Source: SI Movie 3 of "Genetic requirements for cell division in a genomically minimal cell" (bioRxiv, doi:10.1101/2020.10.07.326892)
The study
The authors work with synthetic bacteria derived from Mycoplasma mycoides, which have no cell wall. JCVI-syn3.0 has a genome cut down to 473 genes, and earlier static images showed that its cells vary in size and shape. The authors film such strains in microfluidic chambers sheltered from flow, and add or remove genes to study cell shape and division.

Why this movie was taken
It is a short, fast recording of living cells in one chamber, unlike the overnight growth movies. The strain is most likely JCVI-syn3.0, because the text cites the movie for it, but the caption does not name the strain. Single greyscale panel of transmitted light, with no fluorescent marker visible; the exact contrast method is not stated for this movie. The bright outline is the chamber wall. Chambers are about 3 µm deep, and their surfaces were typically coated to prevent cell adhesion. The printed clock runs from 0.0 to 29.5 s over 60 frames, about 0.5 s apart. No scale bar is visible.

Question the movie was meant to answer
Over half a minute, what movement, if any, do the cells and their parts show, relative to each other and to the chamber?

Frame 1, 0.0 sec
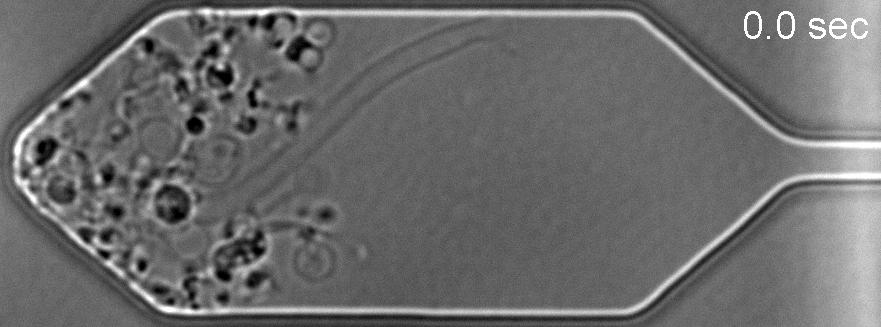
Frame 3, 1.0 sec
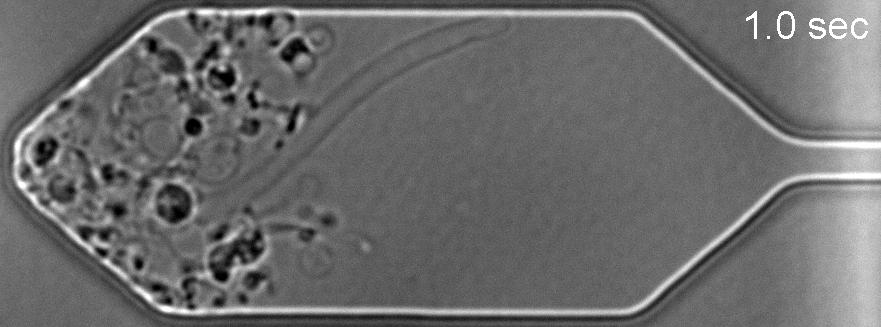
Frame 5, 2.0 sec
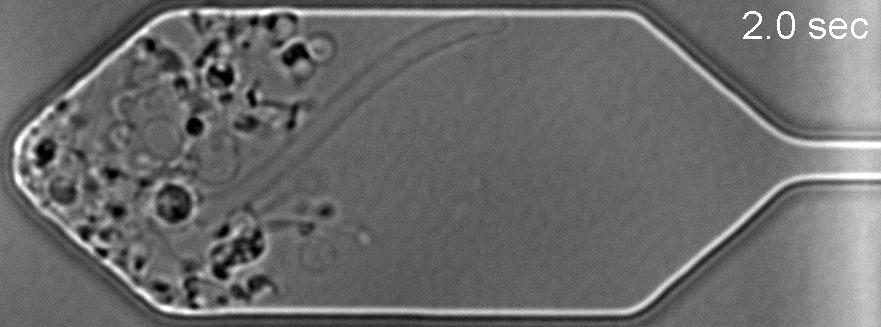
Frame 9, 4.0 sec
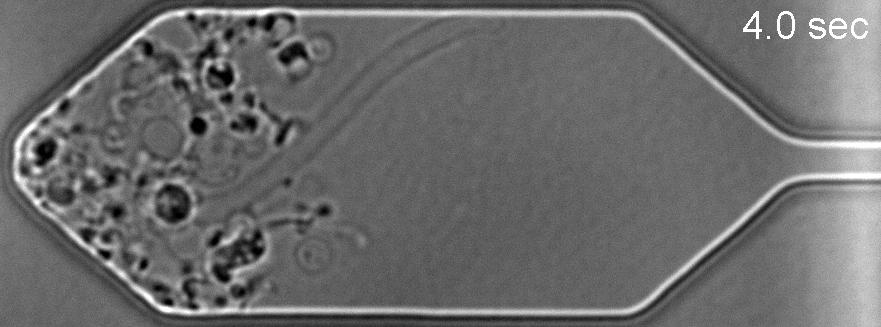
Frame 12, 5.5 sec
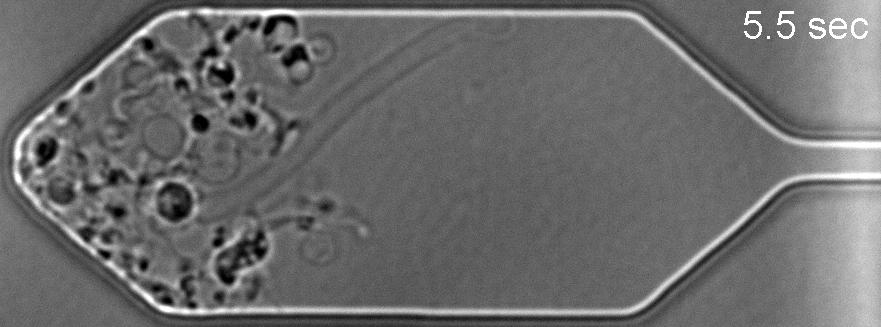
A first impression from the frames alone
Internal pattern of the large mottled cell is frozen, unlike the spots in neighbouring bodies. Seen: pale and dark patches inside this cell of about 2.6 µm keep nearly the same arrangement for 30 s, while spots in the pale vesicles and the granule-filled body move within seconds. A wedged or adhering outer membrane would stop the cell moving or turning, but would not by itself stop loose submicron contents mixing. Inference: the patches may be a gel-like cytoplasm, structures bound to the membrane, packed internal compartments, or a tight cluster of cells. A difference in internal fluidity between cells of one strain would be worth knowing.

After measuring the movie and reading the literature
Large cell's frozen mottling is shared by neighbours
The light and dark patches in one large minimal cell do keep their places for 30 seconds, but so do those in four of the seven other dense bodies measured, including the one offered as the moving contrast, once each body's own jiggling is removed.

A wall-less minimal cell about 2.5 µm across sits among tubes, vesicles and smaller cells. The first reader saw that its light and dark patches do not mix in 30 s and thought that neighbouring spots do. What the patches are needs a membrane-dye z-stack, and fluidity needs FRAP or tracers; neither can be run here.

The first part is right. With the cell's jitter removed, its interior correlates 0.976-0.998 with itself up to 27.5 s, not explained by rim, stage drift or repeated frames. The pattern shifts with the cell edge. Simulated scrambling at 3e-4 µm²/s would have given about 0.90, and at 1e-3 about 0.74, so appreciable mixing would have been seen. One lobe does darken late in the movie.

The second part is mostly wrong. The granule-filled body wanders by nearly a micrometre and rocks, so its spots appear to move within seconds. In its own frame they keep their arrangement: 0.89 after 27.5 s against 0.02 in fixed coordinates. Altogether 5 of 8 dense bodies persist (0.89-0.99) above a cross-body null whose maximum is 0.79. Three do not clearly do so: the left-tip body visibly changes (0.79), a ring-like body dips to 0.76 and one is too small to resolve. The mottled cell remains the steadiest, and a small real difference from the granule body is not excluded, but the large contrast that prompted the finding comes from comparing a held body with a wobbling one.

Of three pale vesicles, only one, loosely tethered, has a speck that clearly changes place between half-second frames, and it may ride on a turning membrane. Another keeps its main speck in place, and the third is nearly empty.

Packed pale inclusions, lobes on the membrane or small cells stuck to the surface would all stay put without any gel. The paper's images show small spheres on large ones and two-tone bodies. In SI Movie 2 mCherry is nearly even in 10 of 10 bright regions whatever their phase texture, but in SI Movie 5 two of 10 regions are brighter where phase is darker, and one SI Movie 2 cell has a hollow. Wall-less bacteria are known to hold pale and dense internal vesicles. A solid-like cytoplasm is possible but untested.

The paper already reads this movie as correlated fluctuation of connected parts; its figures and supplement as read do not analyse single-cell interiors over seconds, and the other movies opened are too slow to test it.

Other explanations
1) Gel-like or glassy cytoplasm holding free inclusions. For: D at or below about 1e-4 µm²/s against roughly 1 µm²/s for a 0.5 µm body in water (Stokes-Einstein, established). Against: nothing shows the patches are free; four other dense bodies also persist. About 0.12.
2) A real but small fluidity difference between the mottled and granule bodies. For: residual change 1.5-5 versus 6-10 grey levels. Against: same upper range of D fits both, and the granule body's early drop (0.96 at 0.5 s) is what wandering, focus and fit error would give. About 0.05.
3) Shade-off or fixed objects above or below. Against: pattern moves with the rim, is irregular and off-centre. About 0.05.
4) Dead cell: not testable in 30 s; about 0.03.
5) Repeated frames, drift or clipping: excluded.
Vesicle C speck: lumen motion versus a speck on a turning membrane not separable.

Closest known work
Nearest: PMC5123018 (opened, passages): Listeria L-forms hold primary internal vesicles that look like medium in phase contrast and denser secondary ones that look like cytoplasm. Same: pale and dense compartments in wall-less bacteria. Left as new: only a 30-s persistence measurement in 5 of 8 dense minimal-cell bodies, with compartment identity unproved.
PMC3368840 (opened, passages): intracellular vesicles in L-forms with species-dependent phase contrast. Same differences.
PMC7264237 (opened, passages): enlarged protoplasts and spheroplasts hold vacuoles that exclude injected fluorescent protein; cells much larger, no interior motion data in passages read.
PMC13707461 (opened, passages): review, cytoplasm glass-like when metabolically inactive; bears on the gel rival only.
PMC12858079 (abstract only): Syn3A nucleoid spans the cell.
PMC3956598 unavailable. My searches found no paper measuring internal mobility in large JCVI-syn3.0 cells.

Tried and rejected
First draft claimed that all dense bodies persist: withdrawn, because the left-tip body (0.79) equals the null maximum and the ring-like body dips to 0.76. The first bound on D lacked re-registration and was loosened. First mottled-cell crop was misplaced, redone in a check. First vesicle C tracker locked onto a neighbour and its MSDs were discarded; redone in a check. Fixed-coordinate correlation rejected as a measure of internal mixing because it reports whole-body motion. Faint-vesicle correlations are noise-limited and not read as mixing. Small black body is too small to resolve.

